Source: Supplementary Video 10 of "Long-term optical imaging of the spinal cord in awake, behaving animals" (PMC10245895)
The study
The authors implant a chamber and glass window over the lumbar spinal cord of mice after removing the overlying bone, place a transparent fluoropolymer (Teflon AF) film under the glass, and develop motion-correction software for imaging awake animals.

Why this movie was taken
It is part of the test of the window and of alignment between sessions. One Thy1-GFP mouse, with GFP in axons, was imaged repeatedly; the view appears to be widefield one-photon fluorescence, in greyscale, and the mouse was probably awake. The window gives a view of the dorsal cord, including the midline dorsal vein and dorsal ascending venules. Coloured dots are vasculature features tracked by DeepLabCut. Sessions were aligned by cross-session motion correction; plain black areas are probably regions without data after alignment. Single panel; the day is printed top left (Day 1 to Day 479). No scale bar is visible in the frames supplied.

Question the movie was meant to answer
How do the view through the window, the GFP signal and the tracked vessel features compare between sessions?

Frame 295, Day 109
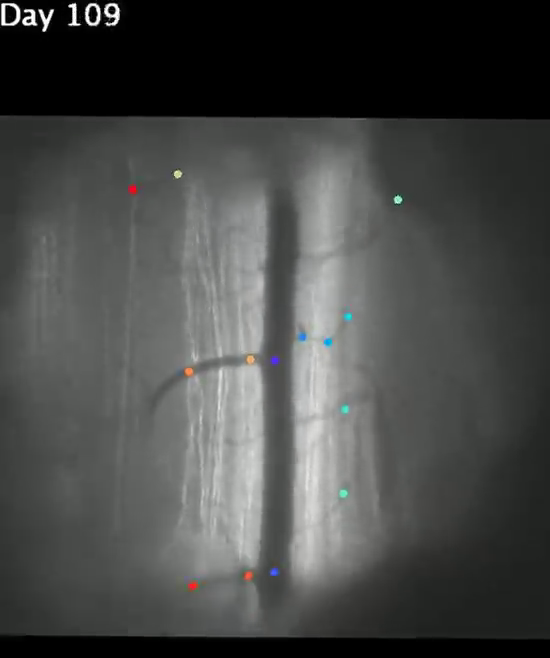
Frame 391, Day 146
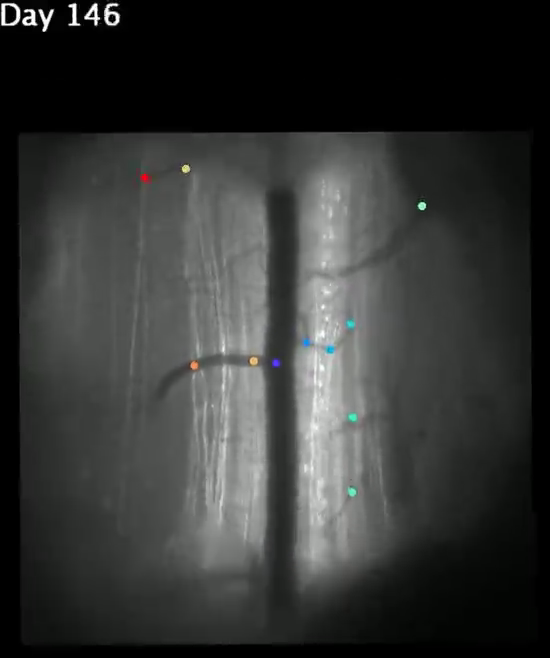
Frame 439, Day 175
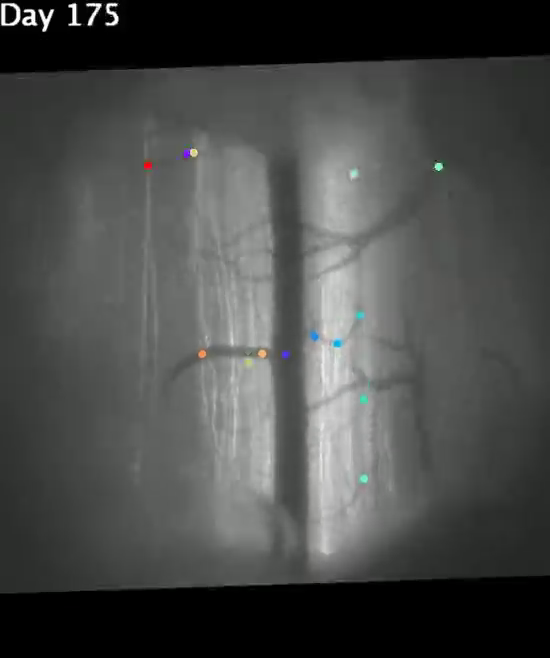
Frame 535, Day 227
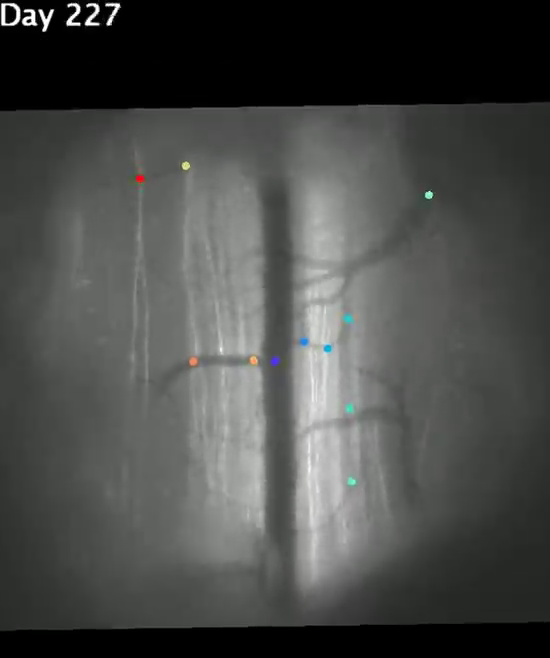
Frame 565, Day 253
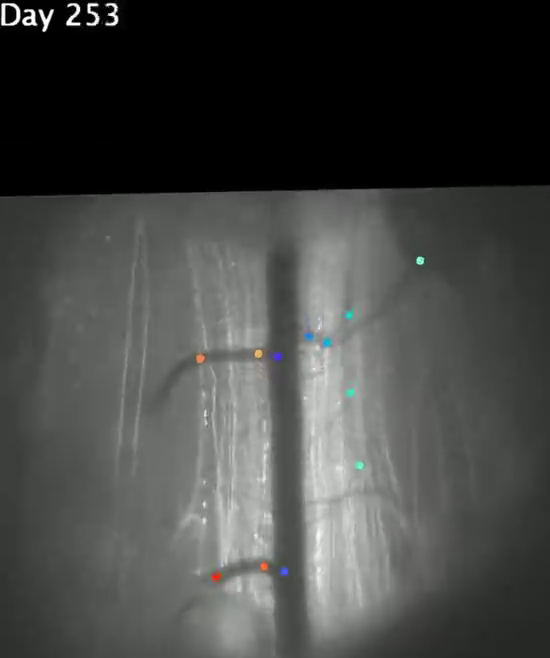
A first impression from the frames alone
Reversible one-sided beading of dorsal column axons lasting about a month. Seen: smooth streaks on Day 127 give way to swellings from Day 128 and longitudinal rows of beads by Days 129-132. The rows are still plain on Days 140-148, thin by about Day 158 and are mostly gone by Day 162, while most axons across the vein stay continuous. Known: cut axons fragment and are cleared slowly in central white matter, and injured axons can also swell and recover. Inference: fixed bead positions and surviving streaks fit either focal swellings that recovered or loss of a subset of axons. One-sidedness argues against a purely systemic cause. The displayed background is darker in this period, so contrast may exaggerate the beads.

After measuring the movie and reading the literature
Right-side spinal axons bead, then fade, unreported
In one mouse imaged for over a year through a spinal window, rows of bright beads appeared along the right dorsal column within about a week and faded over about three weeks, more likely because some nerve fibres broke up and were cleared than because they swelled and recovered, though the film cannot prove which.

What this film cannot show comes first: no single fibre was followed from whole to beaded to its fate, and nothing tests the cause. This is one mouse and one clear right-sided episode.

The dorsal columns of this Thy1-GFP mouse look like bundles of smooth bright threads beside a dark midline vein. On Day 127 the right-hand threads are smooth; by Day 129 some look swollen and wavy; by Day 132 there are strings of separate beads along the visible tract. Counts in two right-hand regions rise from 2 and 1 on Day 127 to 15 and 12 on Day 136, and are 4 and 5 on Day 158. Beads keep their places. With each peak day left out of its own template, pattern correlation climbs from 0.23 to about 0.8 and falls to 0.10 by Day 158.

The display changes on Day 127 and back by Day 167; the authors used different cameras in some sessions. That exaggerates beads. Yet they are almost absent on the first day of the block and fade within it. Peak images degraded to the earlier contrast would still show 5-11 rostral beads, against 0-2 counted. The same test is weaker afterwards: faint beads past Day 162 could be missed. Sharpness also drifts during the rise, and the left caudal count rises too, so one-sidedness rests on the rostral count and on eye.

Fading was called reversible. Clearance of broken fibres would look the same. A strong line is present at 5 of 32 bead sites before, 19 of 32 at the peak and 4 of 32 after, while a neighbouring thread is followed throughout. The main row leaves no line. But the sites had no resolved line beforehand, and threads near the other row appear only afterwards, which suits recovery or a clearer view. I favour loss of some fibres by Wallerian-like fragmentation, at about 62%, with recovery at 22%.

Beads recur around Days 244-256. I first took these to be on the left; measured, both sides change, so I drop the idea of alternating sides.

The text I read stresses stability and does not mention beading; the main figure skips these days, a thumbnail sheet includes them without comment, and histology is of other mouse lines. Beading and fragmentation after injury are well known. What remains is a near-daily record of an apparently unprovoked bout in a preparation shown as stable: a useful caution. Two-photon images of the right tract around Days 120-170, or raw frames, would decide.

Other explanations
(1) Reversible swellings with recovery: about 22%. For: lines at x 325 and 336 after the beads, near the lateral bead row. Against: main row leaves no line; beads become separate and persist for weeks. (2) GFP-filled or autofluorescent phagocytes, not axonal beads: about 12%. For: round, bright, some paired. Against: rows follow the tract and wavy swollen lines come first; late beads may be engulfed debris, which merges with the main reading. Not tested. (3) Camera, focus or display alone: about 4%. For: the episode sits within the display block and sharpness drifts. Against: near absent on the block's first day, pattern lost by Day 158 within it; beads at peak strength would show under the earlier display; beads on Days 244-256 show under the later display. Right-side vessel remodelling in the same months is a possible trigger, untested.

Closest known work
Nearest opened: PMC9005710 (passages): laser-cut spinal axons degenerate with microglia and macrophages along the path, debris mostly gone by 8 days; differs - deliberate cut, faster clearing. PMC7677840 (passages): lag 24-48 h, beading, fragmentation, glial clearance; differs - laser cut, mostly cortex, up to 6 days. PMC6588497 (passages): review of dorsal-column axon degeneration after injury. PMC11014502 (passages): venule clot gives swollen, broken, disappeared axons in 2 h, called irreversible; differs - induced, acute. PMC7324938 (passages): toxin under a spinal glass window, axon loss then full recovery of density by 28 days; differs - toxin, regrowth; a precedent for the recovery rival. Seen only as citations: Farrar 2012, Kerschensteiner 2005, Williams 2014. What is left as new: a near-daily record of a month-long bead episode in a windowed mouse with no stated injury; not found in ten searches, which cover open papers only.

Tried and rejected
My draft claim that a second episode was on the LEFT, giving bouts that alternate sides, is withdrawn. Leave-one-out correlation to Days 253-256 rises on the left (medial 0.35 on Day 240, 0.56 Day 244, 0.83-0.88 Days 253-256, 0.62 Day 268, 0.17 Day 290), but also in the right caudal tract (0.34, 0.42, 0.37-0.73, 0.36, 0.17), and spots are seen on the right on Days 253-256. The view also shifts at about Day 239. Longitudinal/transverse variance ratio: dominated by vessels and black borders. Onset by band: right 98th percentile rises in all 5 bands from 2.7-6.3 (Day 127) to 5.2-11.3 (Day 135), left changes by -4.7 to +0.6 (3 of 5 bands rise slightly); no trustworthy direction of spread, because of view shift and a dim rostral field. Line matching before/after: underpowered. No reliable scale, so no micrometres.

